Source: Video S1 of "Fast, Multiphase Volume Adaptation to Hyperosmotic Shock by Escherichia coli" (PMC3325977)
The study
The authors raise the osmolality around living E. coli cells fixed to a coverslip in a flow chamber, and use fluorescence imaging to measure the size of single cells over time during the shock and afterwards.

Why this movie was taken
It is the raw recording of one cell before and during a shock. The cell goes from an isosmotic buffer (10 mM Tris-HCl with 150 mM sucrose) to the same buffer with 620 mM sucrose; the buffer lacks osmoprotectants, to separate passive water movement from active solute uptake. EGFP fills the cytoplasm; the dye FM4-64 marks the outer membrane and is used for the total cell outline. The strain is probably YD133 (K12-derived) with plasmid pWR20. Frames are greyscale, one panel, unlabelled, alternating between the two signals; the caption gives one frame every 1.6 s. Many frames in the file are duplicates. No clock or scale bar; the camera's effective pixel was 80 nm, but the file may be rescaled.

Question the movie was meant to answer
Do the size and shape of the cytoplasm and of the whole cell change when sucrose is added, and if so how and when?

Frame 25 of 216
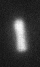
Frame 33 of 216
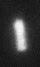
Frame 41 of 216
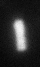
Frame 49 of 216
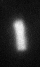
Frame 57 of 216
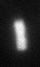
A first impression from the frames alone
The whole envelope deflates with the cytoplasm, then re-widens without cytoplasmic volume recovery. FM4-64 shows the envelope narrowing by over a fifth (frames 25-34), then regaining more than half of that width by frame 109. Over the same time EGFP keeps shortening, and its estimated volume stays near two-thirds to seven-tenths of the original. The envelope's recovery therefore does not need the cytoplasm to win water back. Porins admit sucrose slowly and the inner membrane nearly excludes it. I infer that the periplasm first loses water too, then fills with sucrose and water and lets the wall recoil. Slow viscoelastic wall recovery or loosening of the coverslip contact could give the same trend.

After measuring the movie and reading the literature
Shocked bacterium's outer shell shrinks, then refills
In the one cell filmed, strong sugar solution narrows the bacterium's outer shell and interior together within seconds, and the shell then slowly widens again while the interior stays small, just as the paper that published the movie plots and explains.

Tests not available come first: the movie holds one cell, one shock and one solute, with no porin mutant, periplasmic marker or fixed-cell control. The geometry can be confirmed for 1 of 1 cell; the cause cannot be tested.

A bacterium with two membranes can lose water from two compartments. Here both shrink when sucrose arrives and then part company. The outer-membrane outline narrows from 16.96 to 13.32 px (21%), returns to 15.14 by frames 97-109 and to 16.36 by the end. Five of five early frames lie below the pre-shock range and six of six late frames lie above the early range. 'More than half regained by frame 109' is borderline: the mean is 50%, and only three of six frames pass. Meanwhile the cytoplasm shortens from 31.9 to 27.0 to about 23.7 px while widening, and its modelled volume stays at 0.60-0.73 of the start. My models rise slightly; the authors' contours fall slightly. The gap opens mainly at the poles.

Several measurements count against a simple account. The cell moves about 1.3 px sideways and turns by about three degrees at the shock, then turns back as it widens, so loosened or uneven contact is a live, minor rival. Measuring each frame on its own axis leaves the result: 22% drop, 84% final regain. The two widths share a trend, but their fluctuations do not correlate. At a low threshold the drop is 17%. Focus and display faults are unlikely: cytoplasmic edges sharpen, added blur widens too little, and the display step at frame 37 leaves no step in width. The channels' opposite length trends exclude magnification drift alone.

The best explanation, about 75%, is that sucrose passes the outer membrane but not the inner one, so the periplasm first loses water and then refills, while the cytoplasm stays dehydrated. Slow wall recoil could contribute and cannot be separated here.

The paper states this. Figure 1B plots total volume recovering from about 0.97 to 1.4 um3 while the cytoplasm does not recover, and the text proposes that sucrose entering the periplasm rehydrates it. I read the whole text and viewed every figure; none beyond Figure 1 shows the outer outline. The nearest other paper opened measures length contraction, not re-widening. The authors' 2013 follow-up, relevant by title, could not be opened.

Verdict: real in this cell, and already reported and explained by its authors. Interest is low.

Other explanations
1. Slow viscoelastic recoil of wall and outer membrane: about 13% as main cause, likely contributing. For: gradual saturating widening. Against: nothing decisive; recoil and sucrose entry are coupled and not separable with one solute.
2. Contact loosening, tilt or rolling: about 8% (raised from 4%). For: the cell does move. At the shock its centre shifts about 1.3 px sideways and its FM axis turns from 11.1 to 8.2 degrees; both drift back (to 10.2 degrees) as the envelope widens. My first draft said position and axis were unchanged; that was wrong. Against: aligning every frame leaves the result intact (22% drop, 84% final regain); the EGFP and FM lengths go opposite ways; regain is similar in three thirds of the cell. Asymmetric collapse of a stuck cell would also cause the shift.
3. Focus drift, blur, bleaching or display scaling: about 2%. Against: sharper EGFP edges, blur too weak, no step at frame 37; stage z held by feedback. No fixed-cell control exists.
4. Active solute uptake: about 2%. For: a small cytoplasmic rise in my models. Against: buffer without osmoprotectants, and the authors' contours fall slightly.

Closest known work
PMC3325977 (source, opened): same cell, same observation, same mechanism. Nothing in the finding is new beyond naming wall recoil and loosened contact as alternatives to the rehydration proposal, which the text does not discuss.
PMC8418109 (nearest other paper opened, passages only): plasmolysis and length contraction after large hyperosmotic shock, outer membrane comparable in stiffness to the wall. Same: envelope shrinks on shock. Differs: length, not width, and no re-widening in the passages read (non-dividing cells mostly keep a stable length).
PMC3686340 (Pilizota and Shaevitz 2013, not openable; title): title says plasmolysis and cell shape depend on solute outer-membrane permeability; contents unchecked.
PMC10469335 and PMC7156740 (openings only): outer membrane load bearing and Lpp; not envelope refilling.

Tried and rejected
Two-ridge FM4-64 fit: degenerate in frames 25-60 (inner term at or near zero), giving a 45% collapse and 68% regain that I do not use, nor its volume or 90 s time constant. Width correlation as evidence of coupling: dropped after detrending gave r = 0.01. My claim that the cell did not move: withdrawn; widths re-measured on per-frame axes. Defocus, magnification and the frame-37 display step tested as causes and rejected. Frames 21-22 are about 0.4 px wider just before collapse in both channels; FM frame 22 is also blurrier (sigma 2.05 to 2.38), so I do not read it as swelling. Searches for a direct solute test returned nothing openable.

